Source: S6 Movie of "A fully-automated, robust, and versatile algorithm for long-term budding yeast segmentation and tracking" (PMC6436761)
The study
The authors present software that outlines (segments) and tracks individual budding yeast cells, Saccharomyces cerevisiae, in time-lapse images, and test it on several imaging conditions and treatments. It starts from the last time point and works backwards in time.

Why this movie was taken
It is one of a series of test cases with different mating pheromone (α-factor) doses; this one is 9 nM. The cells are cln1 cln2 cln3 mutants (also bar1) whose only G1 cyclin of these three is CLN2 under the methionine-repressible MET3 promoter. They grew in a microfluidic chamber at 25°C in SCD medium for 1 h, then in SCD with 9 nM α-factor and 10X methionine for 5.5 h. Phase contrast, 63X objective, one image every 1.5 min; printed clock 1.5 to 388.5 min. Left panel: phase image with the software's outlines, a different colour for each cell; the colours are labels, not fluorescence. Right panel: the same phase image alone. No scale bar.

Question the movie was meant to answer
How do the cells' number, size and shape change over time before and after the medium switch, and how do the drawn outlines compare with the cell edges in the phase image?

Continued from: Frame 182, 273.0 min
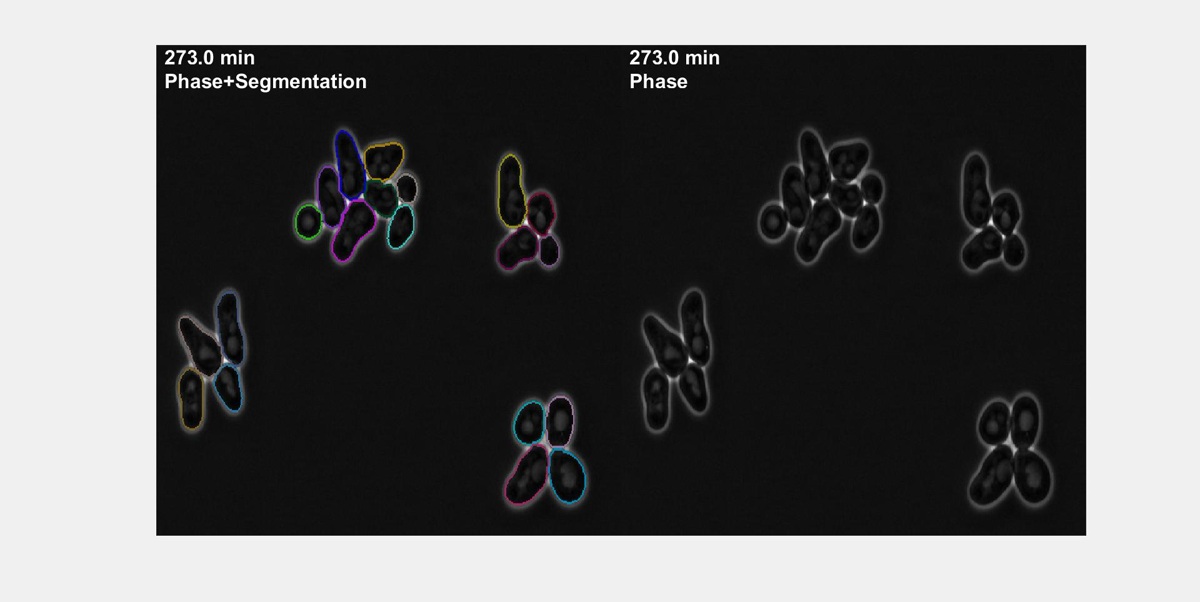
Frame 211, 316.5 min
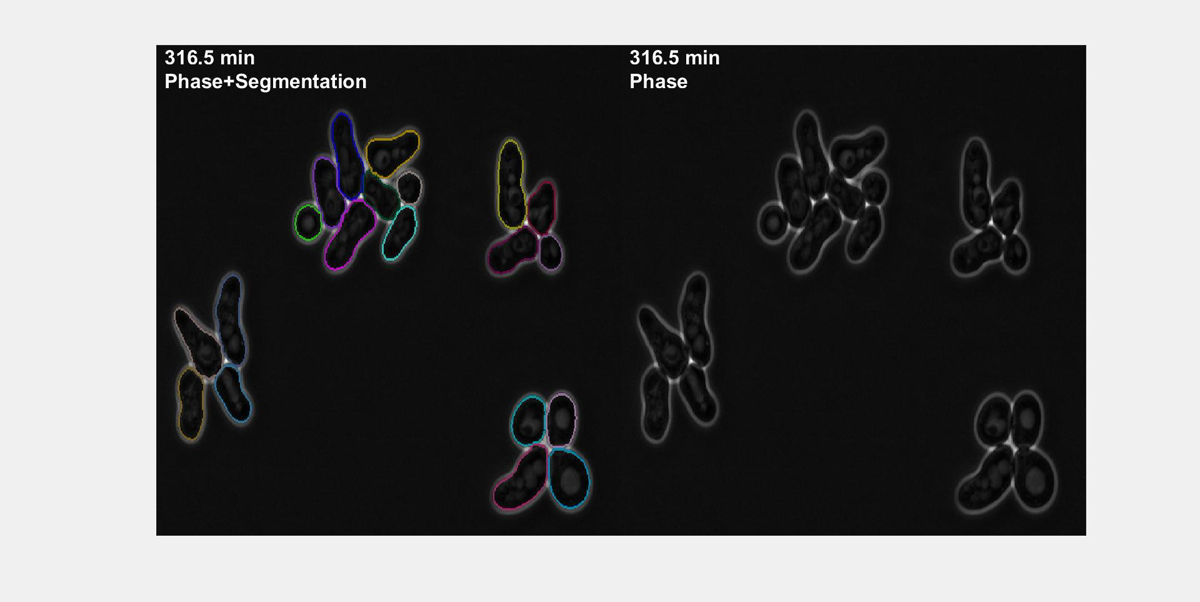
Pheromone-directed growth now includes the cell that escaped the early arrest. In the right-hand cluster, the mother of the late bud draws its free end into a tapered tip, clearest from about 295 min, some 125 min after that bud appeared. In other work, Cdk1 activity dampens pheromone signalling at Ste5 during the cycle, so this timing fits a cell that finished its late division, returned to G1 and only then polarised. Division itself remains unseen. The late bud still enlarges, by about 30% in area, but stays oval.

The chain's late corner lengthens steadily into a definite blunt lobe, confirming it as a projection. The chain's third cell, hemmed in between its neighbours, also polarises: from about 285-306 min it draws a tip into the gap beside the longest cell. The longest chain cell and three of the left-hand cells keep extending at their outer ends. The fourth, the lower cell on the inner side, lengthens too, but its end begins to bend sideways from about 305-315 min, so its polarity site is probably drifting. In the lower cluster, one cell elongates and curves outward while its large neighbour mainly swells; the chain's round end cell stays round.

No new bud appears about 256 min after the switch. The twenty outlines follow the new tips and longer lobes closely.

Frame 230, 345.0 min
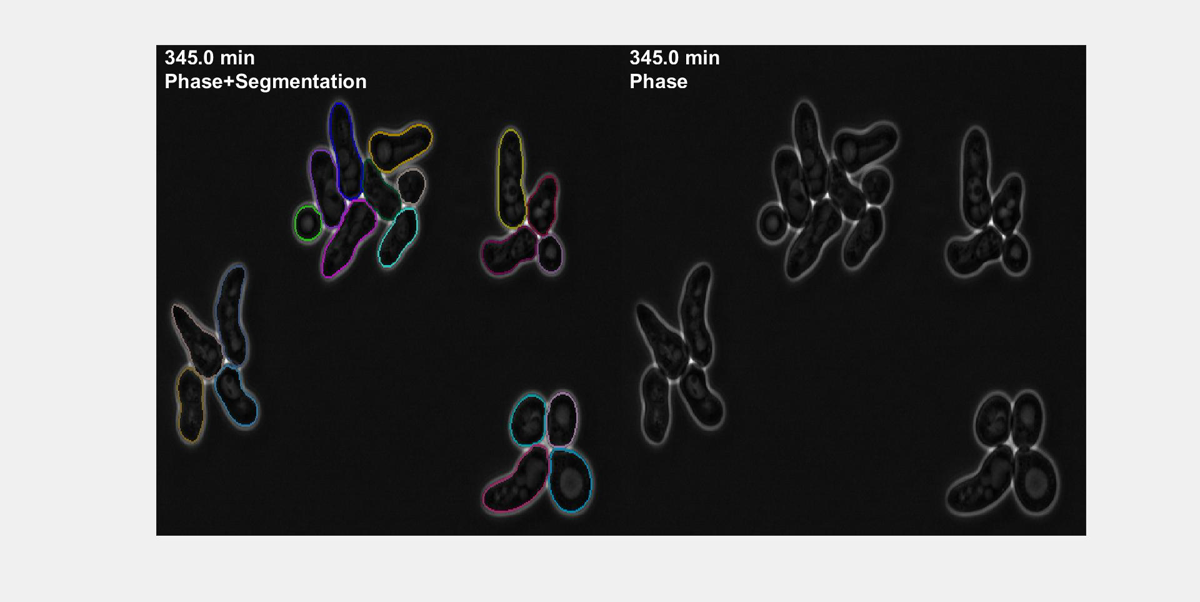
Receptor-driven polarity still governs growth, but the growth site keeps shifting in some cells. In the left-hand cluster, the lower cell on the inner side, already bending at about 315 min, now broadens at its end and turns clearly sideways by 330 min. No neck forms, so this is probably a polarity patch drifting or a second wide lobe beginning, rather than a bud. In other work, the polarity site moves about in G1 cells whose mating MAPK is switched on without a pheromone gradient (PMC9027094). Its tall neighbour also curves as it extends, while the other lower cell has almost stopped growing.

Elsewhere the sites persist. The longest chain cell, the chain's late lobe and the tallest right-hand cell lengthen with little widening, the chain's lower cell narrows toward its tip, and the third cell's tip pushes further up between its neighbours. In the lower cluster, the curved cell gains about 16% in area by extending, while its large neighbour swells by about 11%; the other two gain 5-8%. The late bud grows as fast as many polarised cells, also about 16%, without changing shape, whereas the chain's round end cell barely grows.

No new bud appears 285 min after the switch, so division stays blocked while biosynthesis continues. The twenty outlines follow the bent and broadened tips closely.

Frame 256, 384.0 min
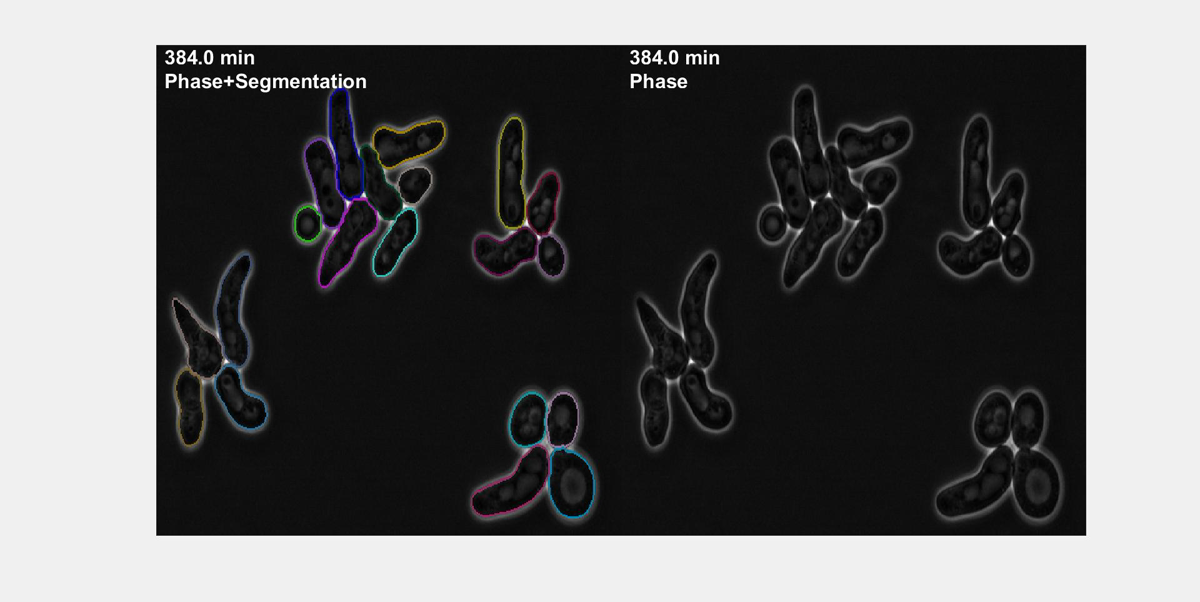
The arrested cells keep growing at their polarity sites, and in two of them the site is turning. In the left-hand cluster, the sideways bend on the lower inner cell becomes a rounded lobe with a broad base. It is still neckless more than an hour after it began, favouring a drifting Cdc42 patch over a bud. In the right-hand cluster, the cell below the tall one curves its outer end in the same way.

The response also probably gains a late member: the small rounded cell between the chain's late lobe and a lower cell draws out a blunt corner toward free space by 370-384 min. Perhaps it had to grow larger or signal longer first.

The longest chain cell, the third cell, the late lobe and the tall left-hand cell lengthen steadily, showing persistent sites, while the lower cluster's large cell still swells without a tip, gaining nearly a fifth in area. The late bud also enlarges without a tip, and the round end cell hardly changes.

No new bud appears 324 min after the switch. The twenty outlines follow the curved tips and the new corner well.

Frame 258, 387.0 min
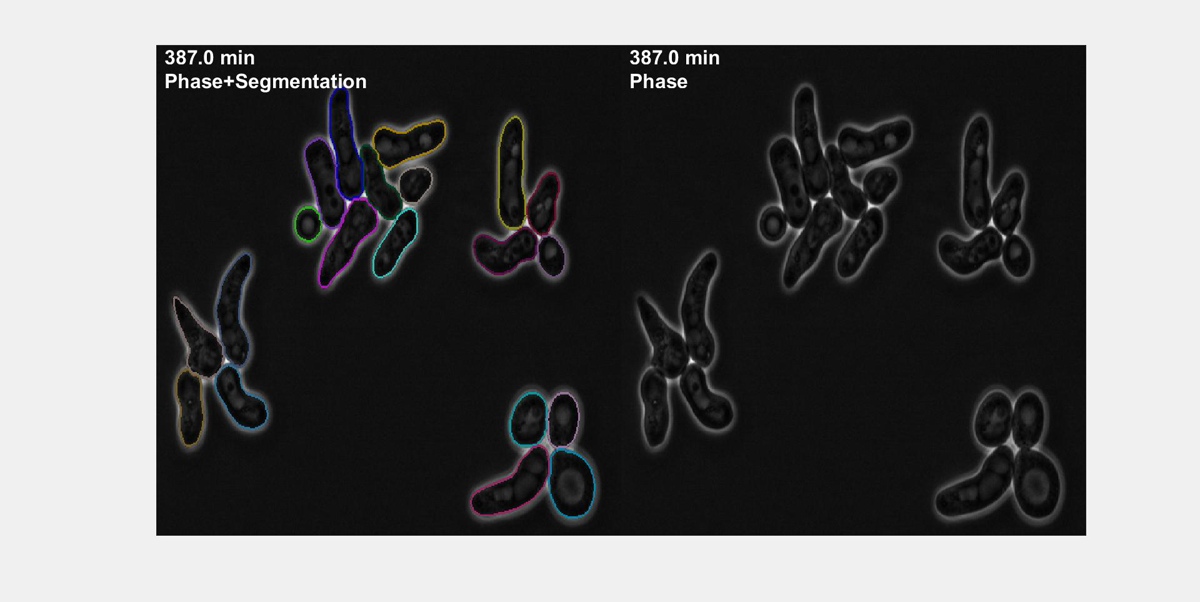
The cells stay arrested and polarised, with no visible change in form over these 3 min. That is expected, because their projections lengthen over tens of minutes. No bud or neck appears 327 min after the switch, and the newest blunt corner and the two curved lobes keep their shapes. Inside several cells, pale and dark bodies change position or contrast, most clearly in the left-hand tall cell of the chain cluster. This probably reflects vacuoles and other organelles moving, though small focus changes could contribute.

Ten bodies have become twenty: nine budded around the switch and the tenth probably made the late bud, so each founder apparently budded once before the block held. Growth since then has gone into enlargement and, in most cells, projections. Phase contrast alone cannot separate Cln2 loss from α-factor as the cause of arrest, but the shapes point to pheromone signalling.

The twenty outlines still follow the cell edges closely, near the last time point where backward tracking begins.

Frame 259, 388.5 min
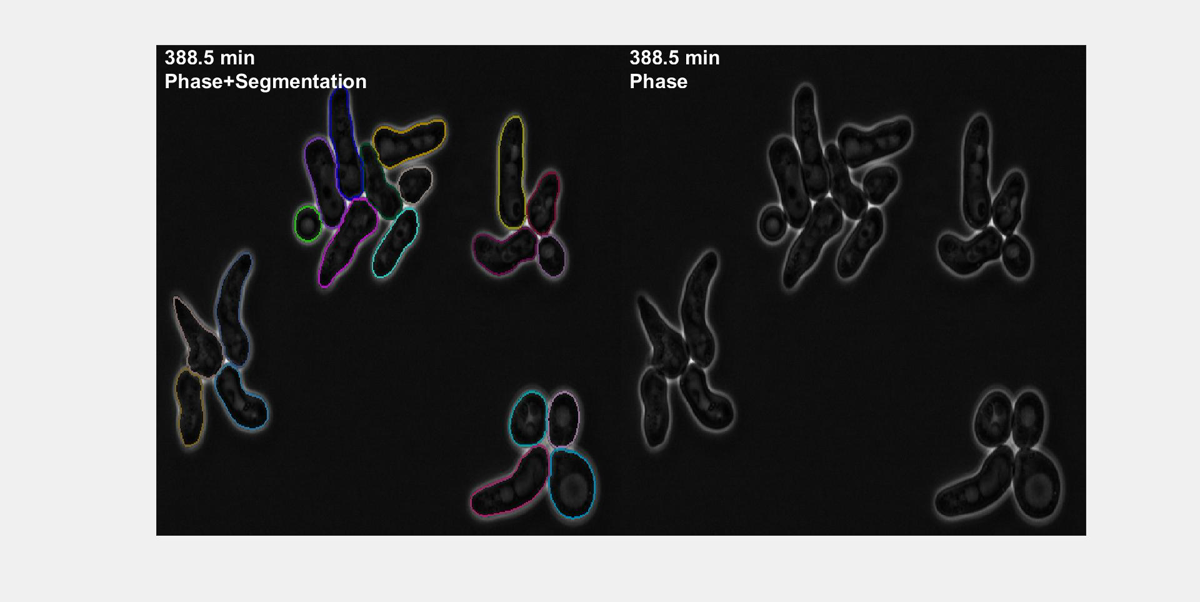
The cells remain arrested and polarised, and no wall growth is resolvable in 1.5 min, as expected for projections that lengthen over tens of minutes. No bud or neck appears 328.5 min after the switch. Only the cell interiors change. In the chain's late lobe, the single round pale body near the tip gives way to two smaller pale patches, and in the lower cluster's upper left cell the pale areas take on a branched form. These are probably vacuole lobes moving or changing shape, although a small focus shift could also alter them, and one frame cannot show fission.

The movie ends with about fifteen of the twenty cells carrying a projection or blunt corner. The chain's round end cell, the late bud and three lower-cluster cells remain rounded or oval despite probably similar pheromone exposure, so 9 nM gives an uneven shape response while budding stays blocked. The twenty outlines still match the phase edges closely at this last time point, where backward tracking starts.

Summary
Yeast need a G1 cyclin to pass Start and bud; here only MET3-driven CLN2 supplies it, so methionine should stop new cycles without stopping biosynthesis. Before the 60 min switch, five of the ten bodies made buds (first visible about 24-36 min). Four more buds appeared just before or around it (54-62 min), probably from cells already past Start. About four-fifths of growth went into these buds from 72 to 110 min. By 159 min budding had paused and mothers were growing as much as their buds, which suggests G1 arrest after division. The one cell that had not budded made a pointed corner from about 87 min and then, at a second corner, a late bud by about 170 min, perhaps from residual or leaky Cln2. From about 166-204 min, growth became polarised into broad, neckless lobes, probably mating projections built where Ste2 signalling holds Cdc42 and secretion. More cells joined between about 255 and 384 min, and two tips turned sideways, the first from about 305-315 min. By 388.5 min, about fifteen of twenty cells had a projection or blunt corner, and no further bud had formed. Division itself was not directly visible.

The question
The movie answers most of this. Ten bodies at 1.5 min become nineteen by about 62 min and twenty by 170 min, then stay constant. Rounded cells and buds give way to lobes by 204 min and long or bent projections by 345-388.5 min. There is no scale bar, but relative size can be measured: total outlined area rises about 6.5-fold from 72 to 384 min while only one body is added, first mostly in buds, later by swelling or tip growth. The outlines follow most edges closely, just inside the halo. They lag new buds by anything from almost nothing to about 10 min, are irregular on the smallest buds, and include two emerging tips in their mothers, the fourth chain cell's until about 57 min and the late bud's at 166.5-168 min. This movie cannot separate Cln2 loss from α-factor.

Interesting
1. Neighbours grow differently. In the lower cluster one cell elongates and curves while its large neighbour gains area at a similar pace without a tip; the chain's round end cell barely grows after 204 min. The pattern is clear, the causes are not. A dose near the polarisation threshold is possible, and in the series' 3 nM movie most cells swell into ovals. But in another study of cells lacking Bar1, 93% shmooed at 2 nM (PMC4831791), so strain or cell state may matter more. The round cell may be damaged. A FUS1 reporter with a Cdc42 or Bem1 marker and a viability dye would test this.

2. One cell budded about 110 min after the switch, and polarised some 125 min later. Its area stayed level while the bud grew, so I am confident of bud and mother. Leaky Cln2 followed by regained pheromone sensitivity would explain it. In the series' cln1 cln2 cln3 movie without pheromone, buds also return after a long pause (by about 245 min), and late buds appear at 12 nM, so the block is not absolute. Tagged Cln2, Whi5 and a septin marker would test it.

3. Two tips turn late without forming necks, and the late-budding cell's first corner stalled. The polarity site may be wandering, or a second lobe starting; contact with neighbours is less likely but possible. The bending is clear, the mechanism a guess. Bem1-GFP imaging of isolated cells across doses would distinguish these.

